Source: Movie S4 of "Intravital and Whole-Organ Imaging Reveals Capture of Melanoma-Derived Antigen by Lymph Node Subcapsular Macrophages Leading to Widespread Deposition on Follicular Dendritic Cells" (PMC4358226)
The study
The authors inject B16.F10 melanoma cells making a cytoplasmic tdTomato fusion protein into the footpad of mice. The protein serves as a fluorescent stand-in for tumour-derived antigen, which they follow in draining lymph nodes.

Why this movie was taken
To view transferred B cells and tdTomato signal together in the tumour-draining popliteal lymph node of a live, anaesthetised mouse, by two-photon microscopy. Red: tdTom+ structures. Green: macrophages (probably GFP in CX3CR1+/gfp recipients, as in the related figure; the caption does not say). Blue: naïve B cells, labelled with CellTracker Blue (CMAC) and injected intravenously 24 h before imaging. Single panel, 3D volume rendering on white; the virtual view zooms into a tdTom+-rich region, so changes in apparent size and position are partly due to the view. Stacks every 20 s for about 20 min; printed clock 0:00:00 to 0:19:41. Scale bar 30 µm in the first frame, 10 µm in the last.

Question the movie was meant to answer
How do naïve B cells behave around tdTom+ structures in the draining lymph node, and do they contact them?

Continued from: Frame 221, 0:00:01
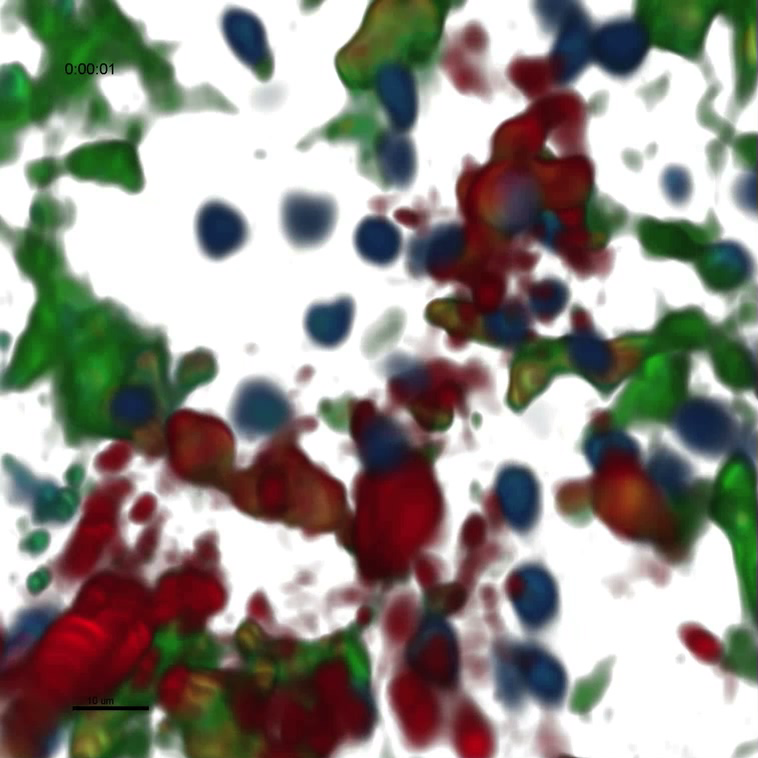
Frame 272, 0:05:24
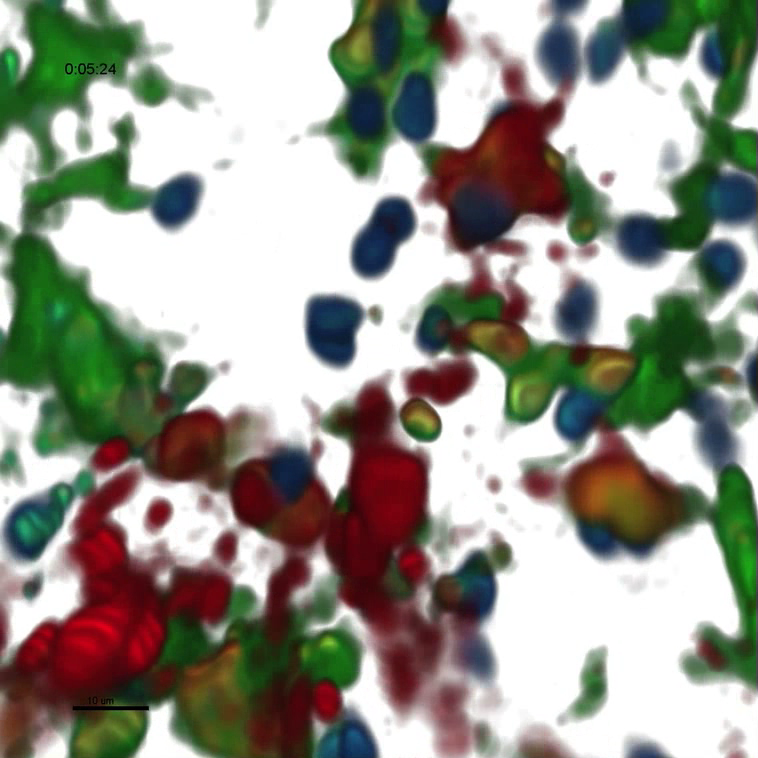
The naïve B cells show a range of dwell times in this replay of the first five minutes. B-cell signal stays within the upper tdTom+ deposit throughout and becomes a distinct cell at its lower edge by 5:24. One B cell may have lingered while the deposit condensed from an open, looped cluster into a stellate mass, though successive cells or shifting depth could look similar. Carrier contraction is a plausible cause.

Pausing does not require this material: a B cell in the unlabelled space to the left moves only several micrometres, then ends beside a macrophage process. Unlabelled stroma probably supports it.

Two overlaps left of the deposits end differently. A speck crossing one B cell at about 4:20–5:00 is clear of it by 5:24, which favours passing contact or alignment. A dimmer tdTom+ patch on the upper cell of a neighbouring pair stays within its outline from about 3:40 to 5:24, so longer contact is possible there, with capture unproven. Lower right of the central mass, the B cell with the marginal tdTom+ patch comes against a dual-signal body by about 4:00 and stays. That body was already present, so their pairing need not mean uptake.

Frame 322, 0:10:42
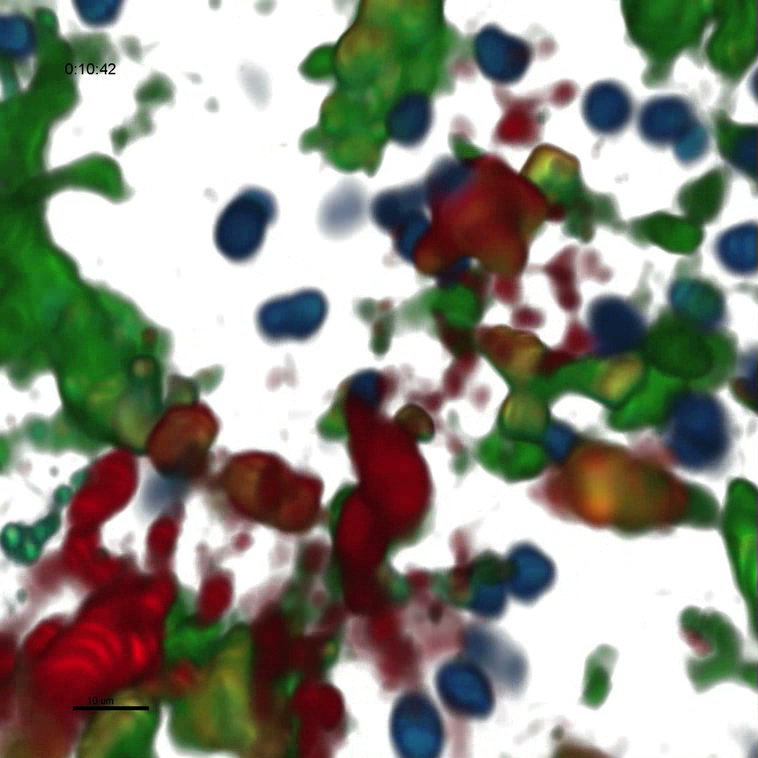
The naïve B cells show how separate short encounters can add up to a lasting B-cell presence around antigen-bearing material. The clearest is just above the upper deposit. At about 6:40 a B cell there carries a tdTom+ patch about 3 µm across within its outline, and the two stay together for over three minutes while the cell rounds up. By 10:24 they part: the cell moves off with no obvious tdTomato and a speck stays behind. That fits a surveying contact without lasting capture, although overlap in depth could contribute. A dimmer patch on a B cell left of the deposit also persists to about 7:40, then is lost from view.

Two neighbouring cells in the unlabelled space part at about 8:00: one, drawn into a teardrop as expected of amoeboid crawling, appears to move off toward another B cell, while the other reaches the tip of the central mass by 8:54, where B-cell signal remains at 10:42. At the upper deposit, B-cell signal shifts from its lower face to its left margin, where several cells overlap by the end. Successive arrivals now look more likely than the single lingering cell I suggested.

Other contacts end with the antigen-bearing body left in place: the B cell over the oval dual-signal body is gone by 7:12, and the one beside the body lower right of the central mass by about 7:40. The central mass lengthens into a twisted, two-lobed form while staying anchored.

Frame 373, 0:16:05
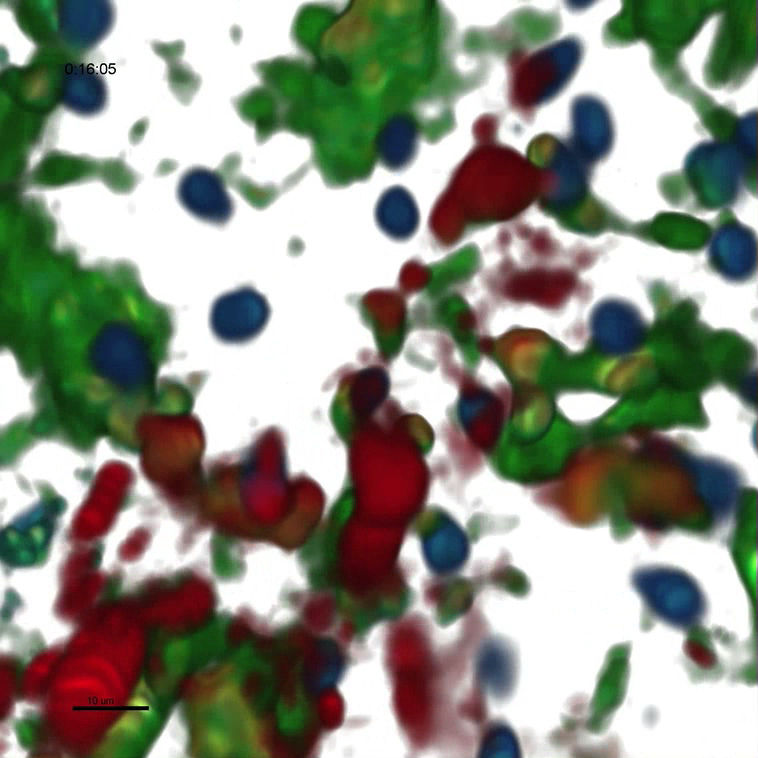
The naïve B cells make both brief and prolonged stops beside tdTom+ deposits. At the upper deposit, a B-cell signal appears to cross from its left margin to its right edge between 10:42 and 13:20. This suggests one cell moving about 6 µm/min, close to the 5.3 µm/min mean reported for B cells in popliteal node parenchyma (PMC9715433). A neighbouring B cell on the left face behaves differently: from about 11:00 it shifts only a few micrometres and stays within about 2 µm of the deposit through 16:05. Adhesion or confinement could hold it; nothing here shows antigen recognition.

Other B cells reach or settle at antigen-bearing structures. Right of the central mass, one slides off a dual-signal macrophage process, meets tdTom+ material by about 13:20 and still overlaps it at 16:05, a close association but not proof of capture. B-cell signal also recurs at the tip of the central mass, partly hidden by tdTomato. One passes the leftmost dual-signal body and stays over the adjoining macrophage from 13:20, and another, probably the blurred cell travelling down the unlabelled space, overlaps the oval dual-signal body by 16:05.

The upper deposit rounds up as its lower extension thins and breaks into beads. A small macrophage fragment or process there then carries tdTomato signal, perhaps through local transfer, although overlap in depth remains possible.

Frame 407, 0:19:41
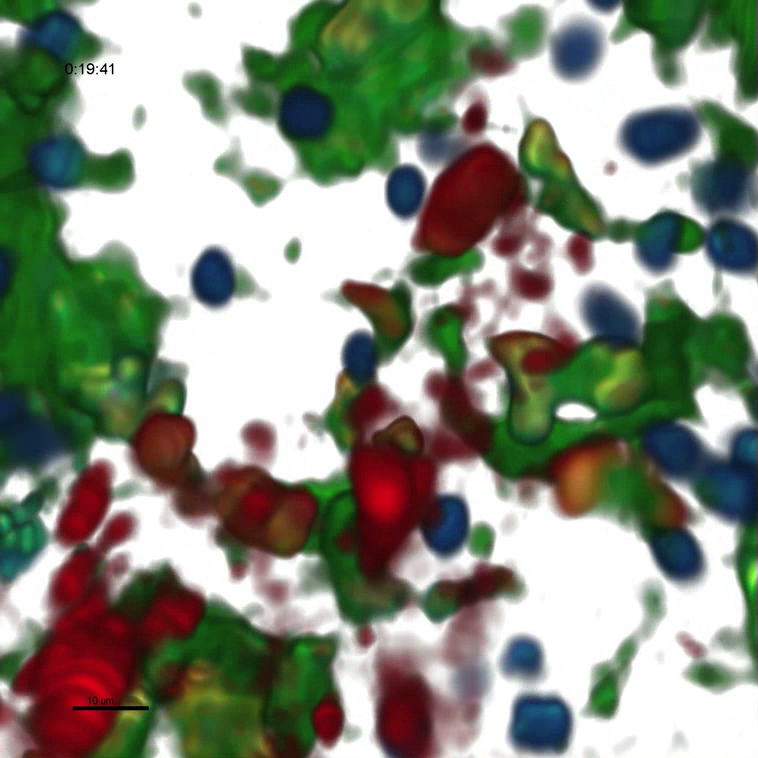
The naïve B cells end this run with several departures from antigen-bearing bodies that stay behind, as expected of serial surveying, but also with some long stays. At the upper deposit, B-cell signal moves back from the right edge over the top by 17:53, then away. Its departure uncovers a slender dual-signal macrophage process, so the small knob and the process I saw separately are probably two ends of one structure. B-cell signal slides off the oval dual-signal body by about 17:20, and the cell overlapping tdTom+ material right of the central mass withdraws behind a dual-signal process by about 17:40. The cell at the tip of the central mass moves off with no obvious tdTomato, though it ends against a dual-signal process beside it. None of these departures shows antigen being carried off.

Other B cells stay. The one at the left face of the upper deposit remains within about 2 µm to the end, over eight minutes in all, and another keeps its place beside the central mass. Meanwhile one crosses about 17 µm of unlabelled space onto a macrophage, roughly 5 µm/min, so the stays are not a general slowing.

The tdTom+ bead near the upper deposit merges with the neighbouring macrophage fragment, and tdTomato brightens on a process farther right. Both fit local uptake by macrophages, but overlap in depth remains possible.

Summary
Lymph carries tumour-derived material into the node, where macrophages and other cells hold it while B cells survey the tissue. Over 20 minutes, macrophages (probably CX3CR1-GFP+) and most tdTom+ deposits kept their arrangement; several macrophages carried both signals, consistent with uptake. About four-fifths of the CMAC-labelled naïve B cells' positions had changed within five minutes. Two approximate tracks ran at 5–6 µm/min, close to the 5.3 µm/min reported for B cells in popliteal node parenchyma (PMC9715433), but many B cells moved less.

Some B cells already overlapped tdTomato at 0:00. A local row formed beside a large dual-signal cell by 10:41 and broke up by 16:04, yet B cells stayed near that cell to the end; in the lower network, B-cell signal stayed at a tdTom+ body from about 11:38 to 18:18, possibly from two cells. The upper deposit changed from a branched cluster to a compact body with fragments. At 19:60 the clock stopped while the view zoomed, so that stretch shows only depth relations. The close-up from 0:00:01 to 19:41 replays the same period.

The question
Partly answered. Naïve B cells move among tdTom+ structures, come very close to them, sometimes linger for minutes, and often leave without obvious tdTomato. The replay shows this best: a B cell kept a tdTom+ patch on its outline from about 6:40 to 10:04, then moved off as a speck stayed behind; another overlapped tdTom+ material from about 13:20 to 17:00 before withdrawing; and one stayed within about 2 µm of the upper deposit from about 11:00 to 19:41.

Physical contact is likely in some cases but unproven. Parallax during the 19:60 zoom separated one apparently touching pair, so overlap alone can mislead. The movie does not show antigen uptake, specific recognition or preference for tdTom+ sites; B cells also lined up along macrophages away from the main deposits.

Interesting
First, dwell times at the same deposit differed widely: one B cell apparently crossed it within about two and a half minutes while its neighbour stayed beside it for over eight. In other settings, macrophages display captured antigen to B cells, which can take it up through complement or B-cell receptors (PMC3365896), but adhesion or confinement could also hold a cell. Confidence in the stay is moderate, in any cause low; comparing antigen-specific with irrelevant B cells, and integrin or complement-receptor blockade, would test this.

Second, the upper tdTom+ deposit, nearly 30 µm long at 0:00:01, was a smooth body of about 15 µm with beads below by 19:41. A carrier cell may be contracting or shedding material. Confidence is low, because GFP-bearing area across the whole field rose steadily by about two-thirds, suggesting depth drift. Drift-corrected stacks with membrane and death markers would help.

Third, small beads with apparent GFP and CMAC signal lay near the upper-left macrophages at both ends of the replay. Macrophages may be clearing dead transferred lymphocytes, or may themselves be fragmenting. Confidence is low, given possible autofluorescence or bleed-through; single-label controls, recipients without CMAC-labelled cells and caspase staining would help.

